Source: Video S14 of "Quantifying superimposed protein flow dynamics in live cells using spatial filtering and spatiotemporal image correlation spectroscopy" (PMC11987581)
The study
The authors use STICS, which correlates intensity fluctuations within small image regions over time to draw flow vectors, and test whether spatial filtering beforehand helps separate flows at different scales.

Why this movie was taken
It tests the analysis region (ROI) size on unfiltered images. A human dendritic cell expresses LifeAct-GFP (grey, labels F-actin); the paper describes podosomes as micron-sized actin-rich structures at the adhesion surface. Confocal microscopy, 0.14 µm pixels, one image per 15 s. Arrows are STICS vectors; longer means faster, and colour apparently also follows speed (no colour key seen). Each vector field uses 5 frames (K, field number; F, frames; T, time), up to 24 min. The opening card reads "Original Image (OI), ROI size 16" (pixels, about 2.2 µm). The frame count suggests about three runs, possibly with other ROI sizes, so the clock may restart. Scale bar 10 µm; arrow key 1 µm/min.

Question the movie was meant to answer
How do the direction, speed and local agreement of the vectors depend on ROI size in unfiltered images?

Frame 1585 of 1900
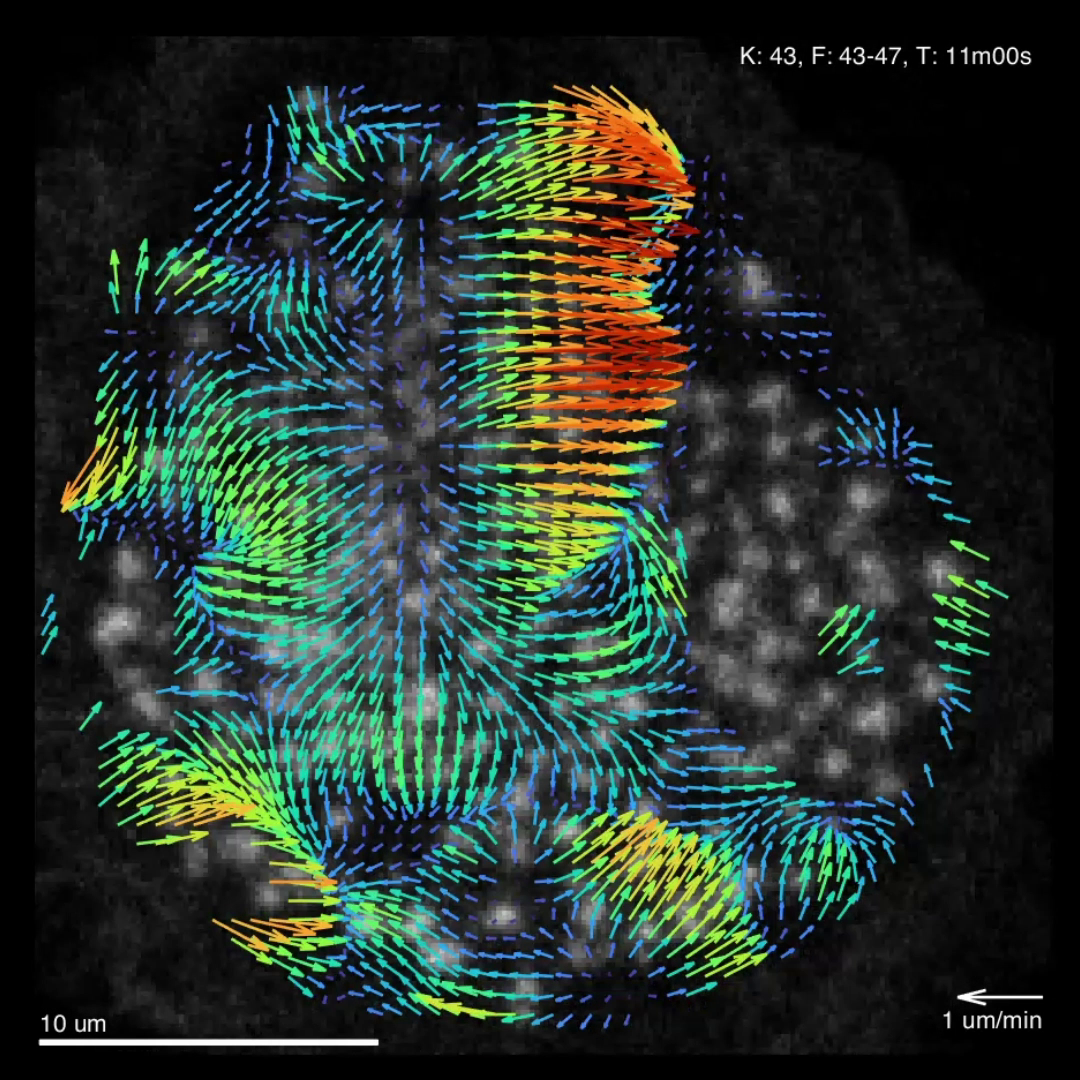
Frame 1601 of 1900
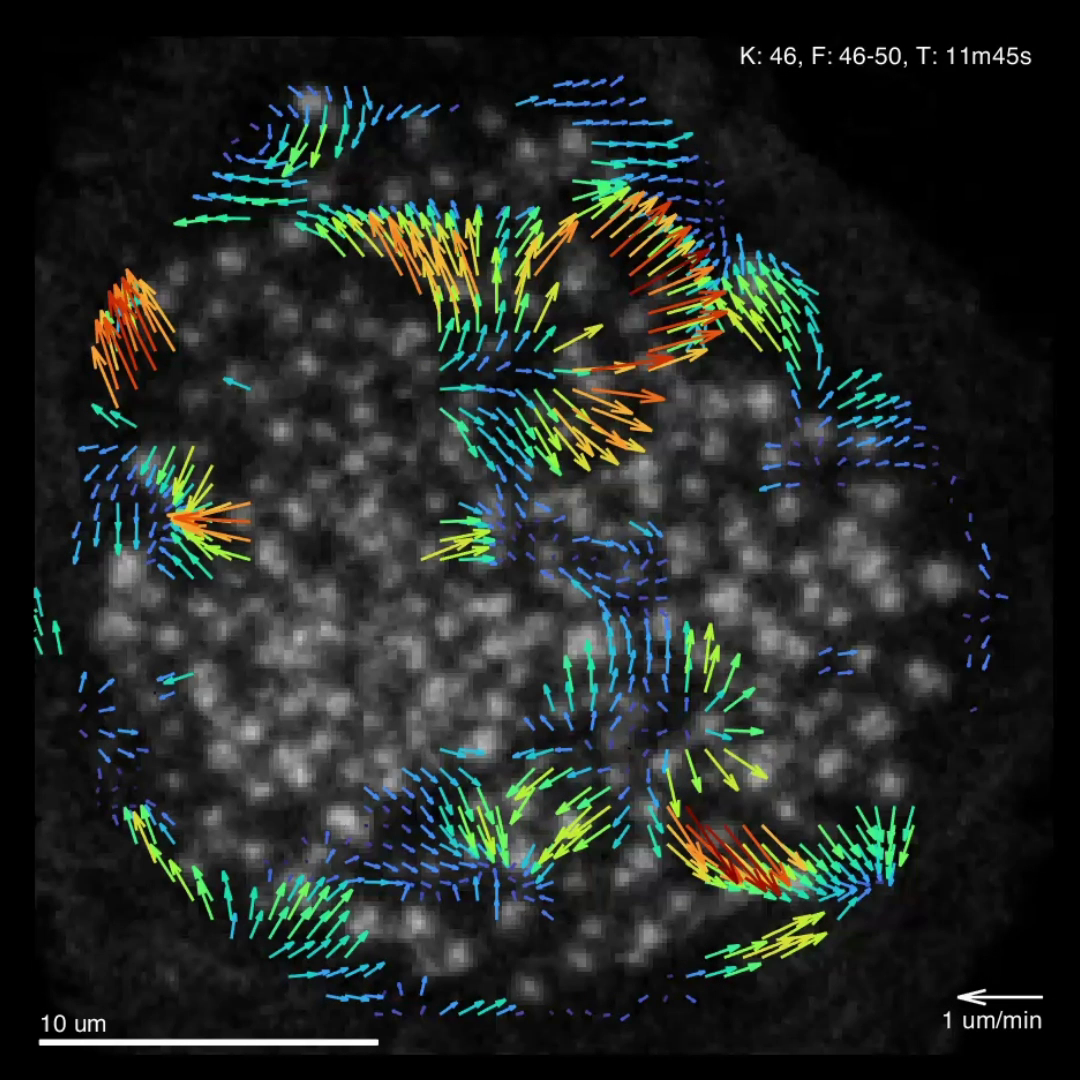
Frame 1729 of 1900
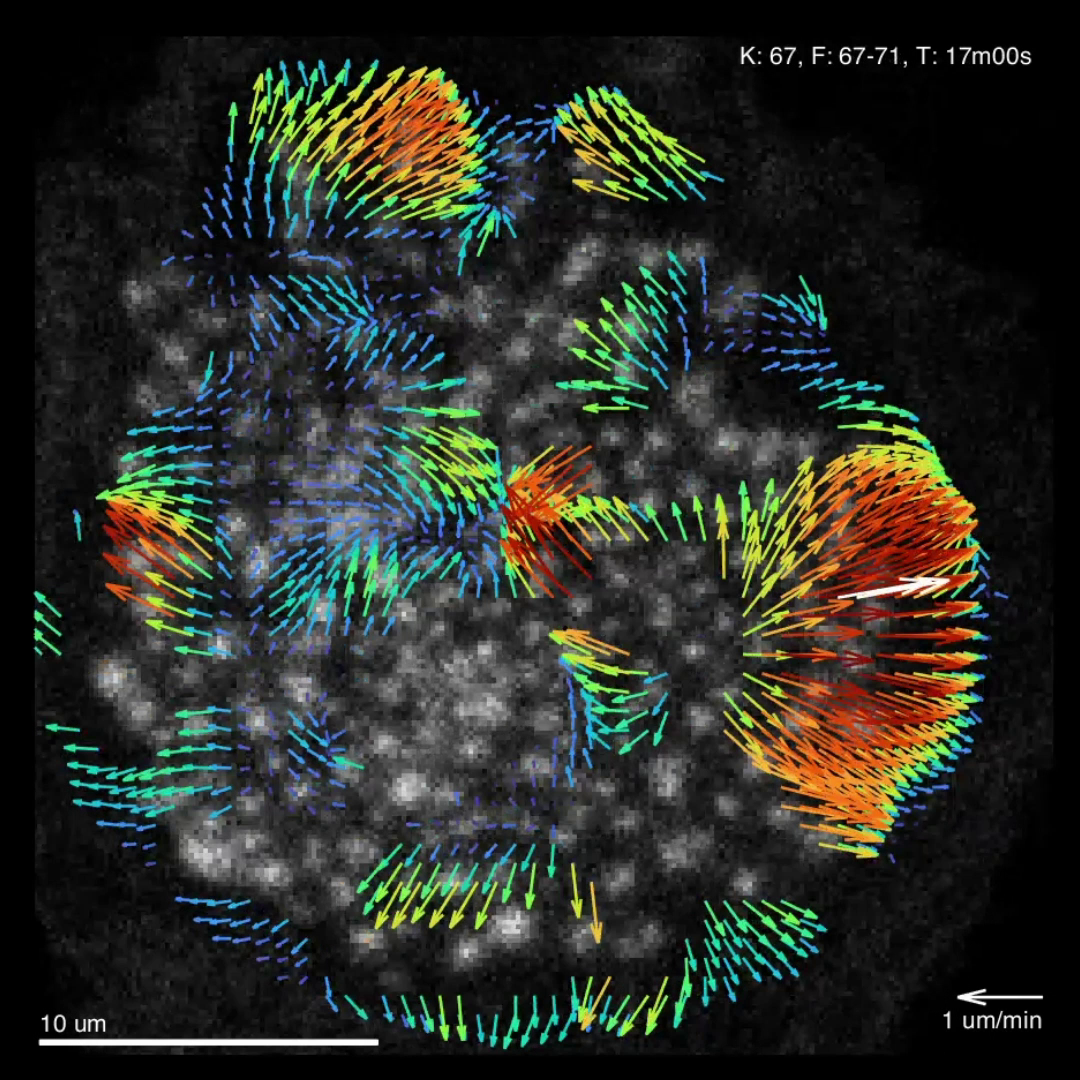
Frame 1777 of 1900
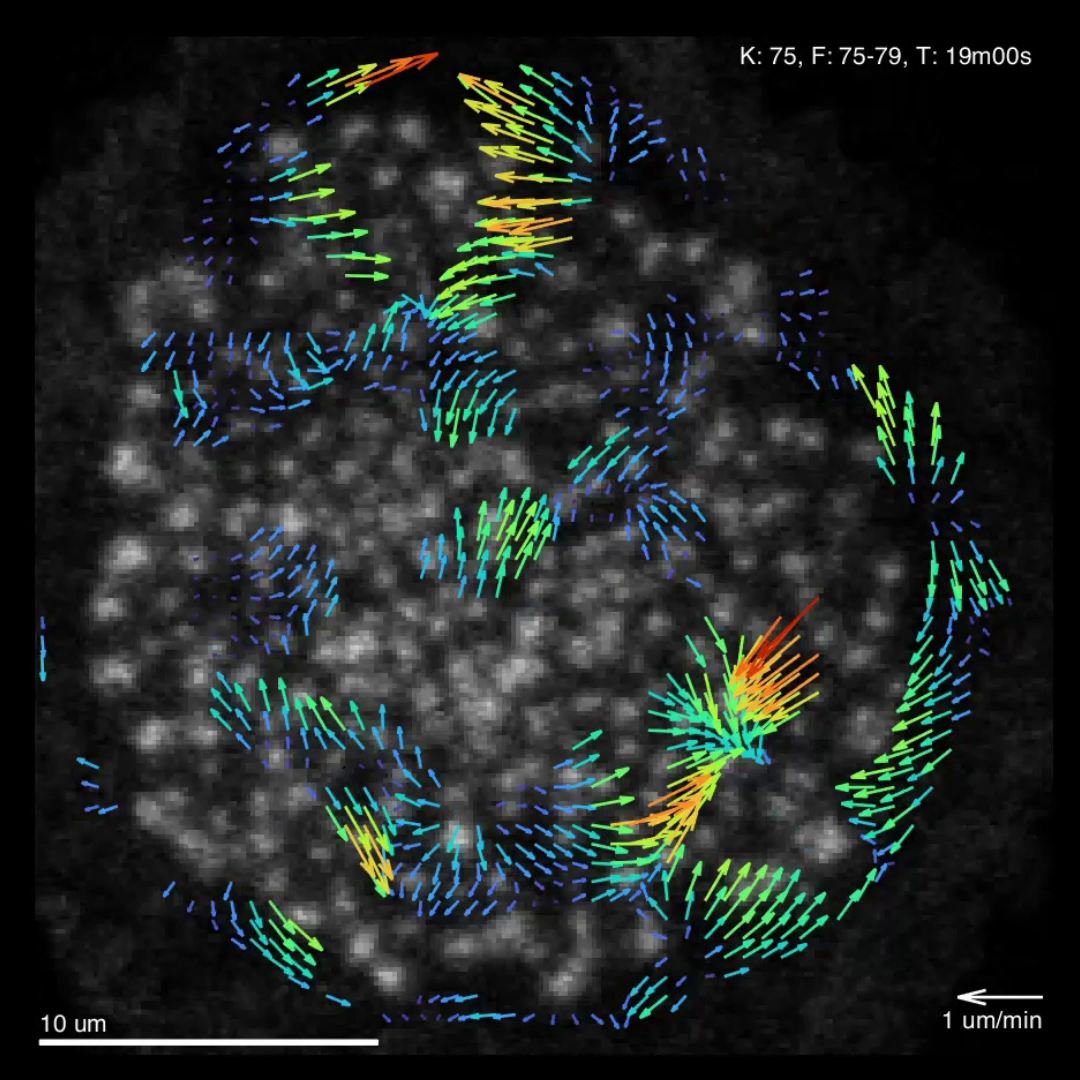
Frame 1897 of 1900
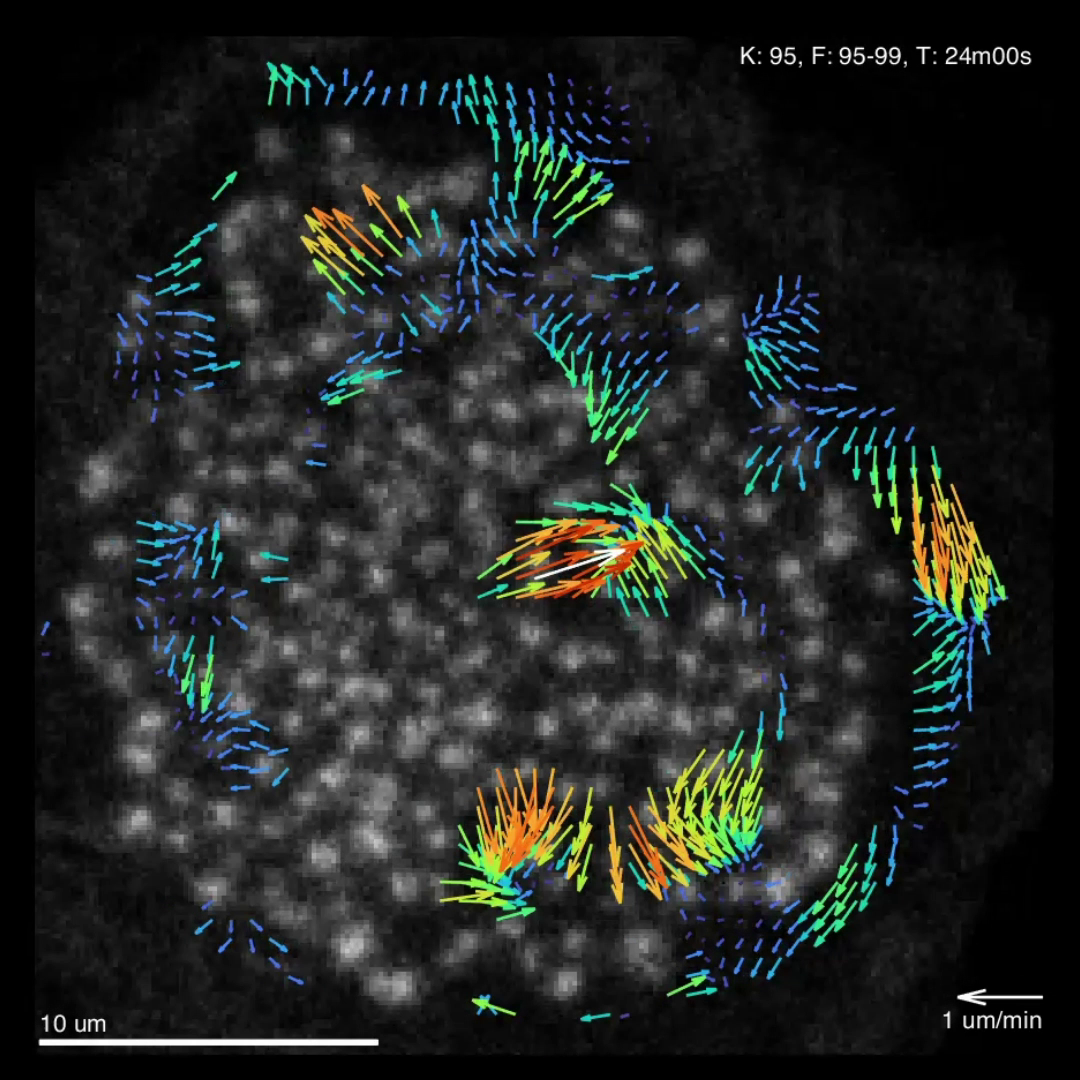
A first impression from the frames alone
Right-lobe actin swaps between inner and outer podosomes and back, while the cores stay in place. Seen: strong outward vectors fill the lobe at 17 min and 17 min 15 s, and many point inward by 18 min 15 s, in a field sharing no images with the 17 min one. LifeAct-GFP in the inner lobe drops by about a third while marginal puncta brighten, then both changes reverse. Cores shift at only about 0.1 µm/min and the border does not follow. Established: podosome actin oscillates over minutes and neighbours can share the phase. Inference: opposite-phase changes in two zones of one cluster suggest competition for a shared actin or nucleator pool, or tension redistributed through the linking cables. The apparent flow would then be a shifting brightness pattern. Only one cycle is seen, so a periodic process is not shown.

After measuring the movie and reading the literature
Actin brightness wave crosses fixed podosomes, partly reverses
In one event in one dendritic cell, actin brightness faded inside part of a podosome cluster (small actin-rich adhesion dots) while the edge brightened, then partly swapped back, with the dots barely moving; the outward half is the very example the source paper shows.

The mechanism was not tested and cannot be tested here. There is one fluorescent channel, one cell and one event, with no z-stack, membrane marker or inhibitor.

The observation is real. The raw, arrow-free series of the same cell aligns with the main movie. In the right lobe the zone 4-6 µm from the cluster edge dimmed by about a third between F66 and F72 and had largely recovered by F80, while the outer 2 µm brightened and then lost part of its gain. At podosome level, all eight tracked rim podosomes brightened and five of six at 4-6 µm dimmed. Mean radial motion was -0.05 um/min, slightly inward. The vectors therefore follow a shifting brightness pattern, as the first reader inferred. The return is weaker: three of eight rim podosomes kept brightening, and only one of four of the deepest recovered.

The cluster edge also moved, retracting 1.7 µm just before the wave. Measured from each frame's own edge, the swap survives, but the rim gain shrinks from 57% to 30% and the deepest zone barely rebounds. Part of the apparent rim change is therefore geometry.

Steady lamella, small drift and simultaneous brightening of the left rim argue against tilt. Interior sharpness rose somewhat during the event, so a focus contribution is not excluded.

Competition between two zones for a shared pool is weakly supported at best. The lobe lost 23% of its summed signal without recovery, while the rest of the cluster gained up to 9%. The steadiness of the total is borderline against surrogates. Across eight sectors, opposed and same-direction changes were about equally common, 44 and 53 windows. Lags between rim and interior had mixed signs, so there is no standing outward wave. A phase-lagged oscillation without material exchange explains the opposite phase equally well. Retraction as a trigger also fails as a rule: 6 of 31 retractions were followed by such a swap, three of them this same episode.

The outward half is the source paper's own worked example. Its excerpt is exactly F63-72. Fig 5D-E plots the inner fall and outer rise, and the early vector windows show the inward motion at the edge. Radial outward waves, with shrinking central podosomes feeding outer ones, are modelled and shown in PMC10202956, and waves that constantly change direction are reported in PMC5062568. What remains unreported in what was read is a partial rebound and preceding edge retraction, seen once.

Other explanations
1) Local competition between rim and interior for one pool (first reader), about 10%: for, right-sector correlation -0.35, circular-shift p 0.04, 1 of 8 sectors, which chance could give, and -0.39 for the lobe with the event removed; against, other sectors -0.32 to +0.44, joint changes of at least 15% are opposed in 44 and same-sign in 53 overlapping windows, lobe sum not conserved.
2) Phase-lagged podosome oscillation without material exchange, about 35% as the full story and compatible with the best reading: correlation positive near -7 and +9 frames. Not separable here.
3) Retraction triggers the wave, about 5%: only 6 of 31 sector retractions with a full follow-up were followed by rim up and interior down by about 10% each, and 3 of those 6 are this same F60-68 episode; by rim dimming, 4 of 20, baseline about 8% (counts; windows not independent).
4) Tension through cables: untestable here.
5) Focus or tilt, about 7%: left and right rims brightened together, lamella steady; no z-stack. Interior sharpness rose 0.50 to 0.61 during F64-70, a measurement that keeps this open.
6) Outward podosome displacement, below 3%: tracks move slightly inward.
7) Zone-mask artefact of the moving edge: explains about half the rim change, not the swap.

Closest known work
Nearest: PMC10202956 (opened): model and LifeAct images of radial outward waves; central podosomes shrink, release G-actin, outer ones grow; periods 5-8 min. Same: outward wave, inner fall, outer rise. Differs: it reports no anticorrelation between podosome pairs in experiments; here opposition is one local episode.
PMC5062568 (opened): waves constantly change direction; neighbours correlate; components travel while podosomes do not. Same: changing flow over fixed podosomes. Differs: no inner-rim swap in the passages read.
Left as new: only the partial rebound and preceding edge retraction of this one event.
PMC5802837, PMC9189428: search listing only, not opened.

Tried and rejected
General rim-interior opposition: not found (44 opposed, 53 same-sign windows). Lobe conservation: rejected. Cluster-wide conservation: borderline. Retraction as trigger: 6 of 31, 4 of 20. Standing outward lag: mixed signs over 8 sectors. Long-range negative spatial correlation: none beyond about -0.01. Limiting-pool search gave no closer case. s016 gave HUVEC.

